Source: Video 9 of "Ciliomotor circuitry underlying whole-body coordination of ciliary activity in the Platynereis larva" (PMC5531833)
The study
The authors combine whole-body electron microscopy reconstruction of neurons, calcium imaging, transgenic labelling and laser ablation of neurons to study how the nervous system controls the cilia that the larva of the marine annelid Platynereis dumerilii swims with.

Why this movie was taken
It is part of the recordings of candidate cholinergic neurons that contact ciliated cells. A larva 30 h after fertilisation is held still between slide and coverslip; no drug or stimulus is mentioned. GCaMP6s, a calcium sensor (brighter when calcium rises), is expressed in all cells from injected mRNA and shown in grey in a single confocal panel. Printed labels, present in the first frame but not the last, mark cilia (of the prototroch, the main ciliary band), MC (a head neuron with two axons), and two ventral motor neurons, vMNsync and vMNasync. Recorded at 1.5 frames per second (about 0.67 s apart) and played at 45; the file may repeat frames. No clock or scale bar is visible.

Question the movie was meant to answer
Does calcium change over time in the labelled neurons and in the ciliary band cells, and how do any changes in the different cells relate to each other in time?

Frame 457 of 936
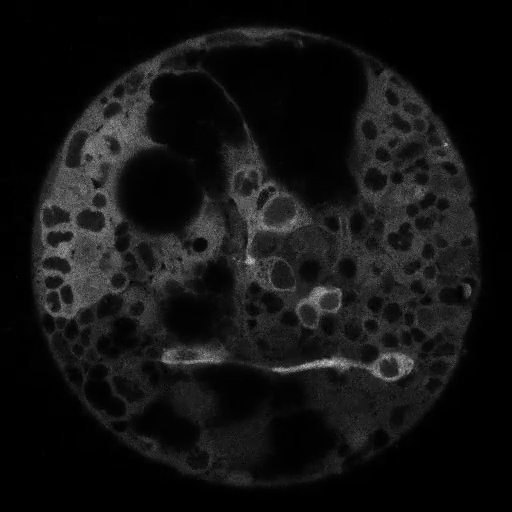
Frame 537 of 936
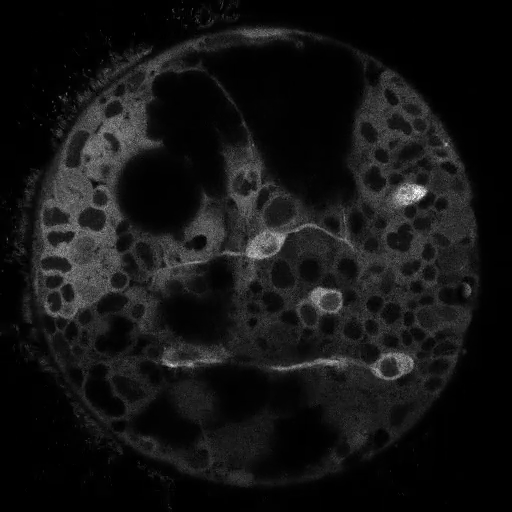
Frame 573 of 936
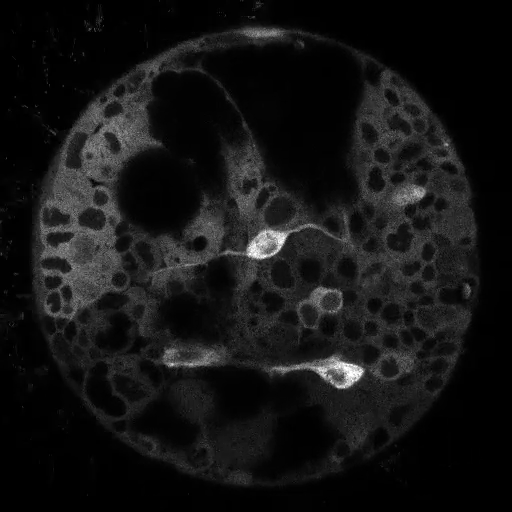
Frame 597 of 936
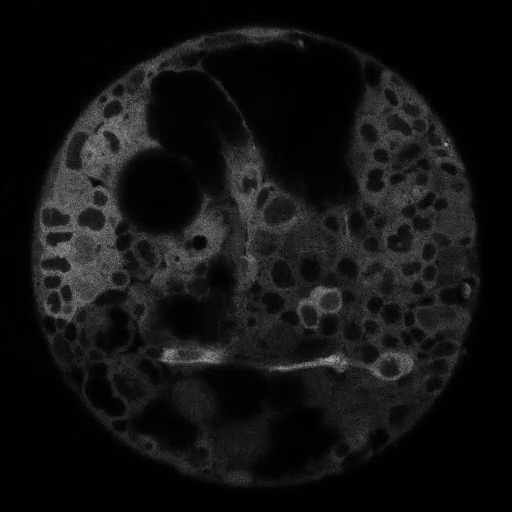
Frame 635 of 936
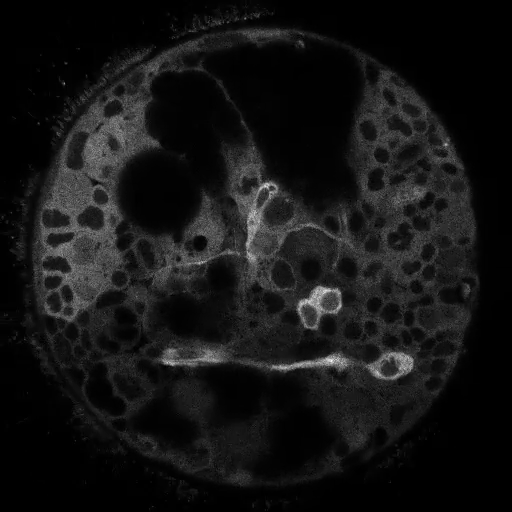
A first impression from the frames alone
VMNasync is suppressed after a short MC bout that barely recruits vMNsync. The bout at 534-537 collapses quickly and hardly lights vMNsync, yet by the notes vMNasync loses about 40% over the next seconds. At 229 vMNasync has also dimmed while vMNsync soma is dark. This separates the two opposed motor neurons: MC or an input shared with MC is a better candidate for the brake than vMNsync. MC is thought to be cholinergic and would be expected to excite, so an inhibitory relay, an inhibitory acetylcholine receptor or a common upstream cell would be needed.

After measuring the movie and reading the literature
Opposed motor neuron dims without its partner's soma
In one larva, a nerve cell that is quiet during ciliary stops lost more than half its calcium signal in a brief stop in which the cell body of its opposite-phase partner barely lit up, but nearby in-phase nerve fibres did light up, so what dims it is not settled.

What causes the dimming cannot be tested in this movie: it needs vMNasync recorded after MC or vMNsync ablation, or under a cholinergic blocker, and neither the movie nor the paper's figures show that. The data are one larva.

The larva stops its cilia in bouts, in which MC and vMNsync brighten and vMNasync dims. The paper reports this opposition and draws stop and go groups opposing each other.

The observation holds. In bout 533-541 MC rises from 32 to 112 and the vMNsync soma only from 24 to 36, yet vMNasync falls from 118 to 64, about 57% after background subtraction. The next bout lights the vMNsync soma nearly twelve times more and gives a similar dip, 59%. Tissue controls and registration exclude motion and focus. A dip above 25% follows 16 of 19 MC onsets; away from onsets the 95th percentile is 19%. Of four bouts with a weak vMNsync soma, three dip (57, 35, 25%) and one hardly does (8%). At frame 229 vMNasync has dimmed with the vMNsync soma almost dark, but part of the fall came as MC was only starting.

The step to MC as the brake is weaker. Dips track MC better than vMNsync soma over bouts (0.47 given soma, p=0.043), but this fades to 0.26 (p=0.27) once an in-phase process in the ventral nerve is included, and over time MC and vMNsync fit equally. That process lights in 18 of 19 bouts, both key bouts included, and a neurite near the vMNsync soma brightens late in bout 533. So a dark soma does not show a silent in-phase motor pathway. The process is no clear culprit either: it lights in two bouts without a clear dip, predicts vMNasync less well over time, and cannot be traced to a cell.

The wiring, from an older larva, shows no MC synapse onto ventral motor neurons, whereas MNr3, drawn by the authors as in-phase, contacts MNl3, drawn as opposed; identities are uncertain. I favour shared alternating drive (50%) over an in-phase motor neuron brake (30%) and MC as brake (15%). Against shared drive, vMNasync fell before the MC soma rose in only 1 of 15 bouts.

What is new is small: in this larva the vMNasync dip does not scale with vMNsync soma signal, and soma signal alone under-reports in-phase activity in the motor nerve.

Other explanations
1) Brake from an in-phase vMN (vMNsync or a contralateral sister) under-reported by the soma (about 30%). For: a process in the vMN nerve lights in 18 of 19 bouts, both key bouts included, and the neurite near the soma brightens late in bout 533; the paper's Figure 9A draws MNr3 as in-phase and MNl3 as opposed, and MNr3 makes 19 synapses on MNl3. Against: that neurite is not brighter at bout peak (46.6 -> 44.3); the process also rises in bouts 169 and 463, which have no clear dip; it predicts vMNasync less well over time (R2 -0.03 to 0.35); it follows the MC neurite (r 0.88) much more than vMNsync soma once MC is removed (0.2-0.25); out of focus at x220-260, it cannot be assigned. Both labelled cells are on one side of the image, so MNr3/MNl3 may not be this pair; the paper calls the match uncertain.
2) MC itself via an inhibitory relay or receptor (about 15%). For: dip tracks MC, 0.47 given vMNsync soma (p=0.043, uncorrected). Against: 0.26 (p=0.27) with the process also controlled; no MC output to vMNs in EM; no dip in bouts 169 and 463.
3) Own fluctuation of vMNasync (about 4%): rejected across bouts, possible for part of any single bout.
4) Motion, focus, bleaching (<1%).

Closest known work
Nearest: PMC5531833 (opened): same cells and movie; opposition of vMNasync and the ciliary band already reported over many larvae. Left as new: in single bouts of one larva the dip does not scale with vMNsync soma, while an in-phase process is lit. PMC4182423 (opened, passages): rhythmic calcium in the most ventral cholinergic neuron with contralateral projection; the passages show no opposed-phase vMN. PMC7017327 (opened, passages): review of pacemaker with arrest and beating phases. PMC12387772 (opened, passages): connectome; vMNs get central interneuron and premotor sensory input, possible unseen routes. PMC6019069 (opened, passages): interneurons and MS cells presynaptic to vMNs. PMC5498132: search listing only.

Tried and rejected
Motion, focus drift, bleaching. Saturation: 0.01% of pixels. No identical consecutive kept frames; skipped frames unchecked, so times in seconds are uncertain. Average pre-MC fall of vMNasync: absent. MC as clearly better predictor: mixed (partial correlation 0.47, p=0.043 over 19 bouts; 0.47, p=0.07 on an earlier list of 16; gone with the process controlled; equal cross-validated fits). Process as better predictor: no. Rate regression favours MC at short lag, but MC also leads vMNsync soma. Lagged partial correlations give MC about -0.2 and vMNsync soma -0.4 at lag 0, favouring vMNsync. The process ROI was chosen after seeing difference and correlation maps, so its correlations are optimistic. Cannot be run: vMNasync after MC or vMNsync ablation, cholinergic block, tracing of the process.

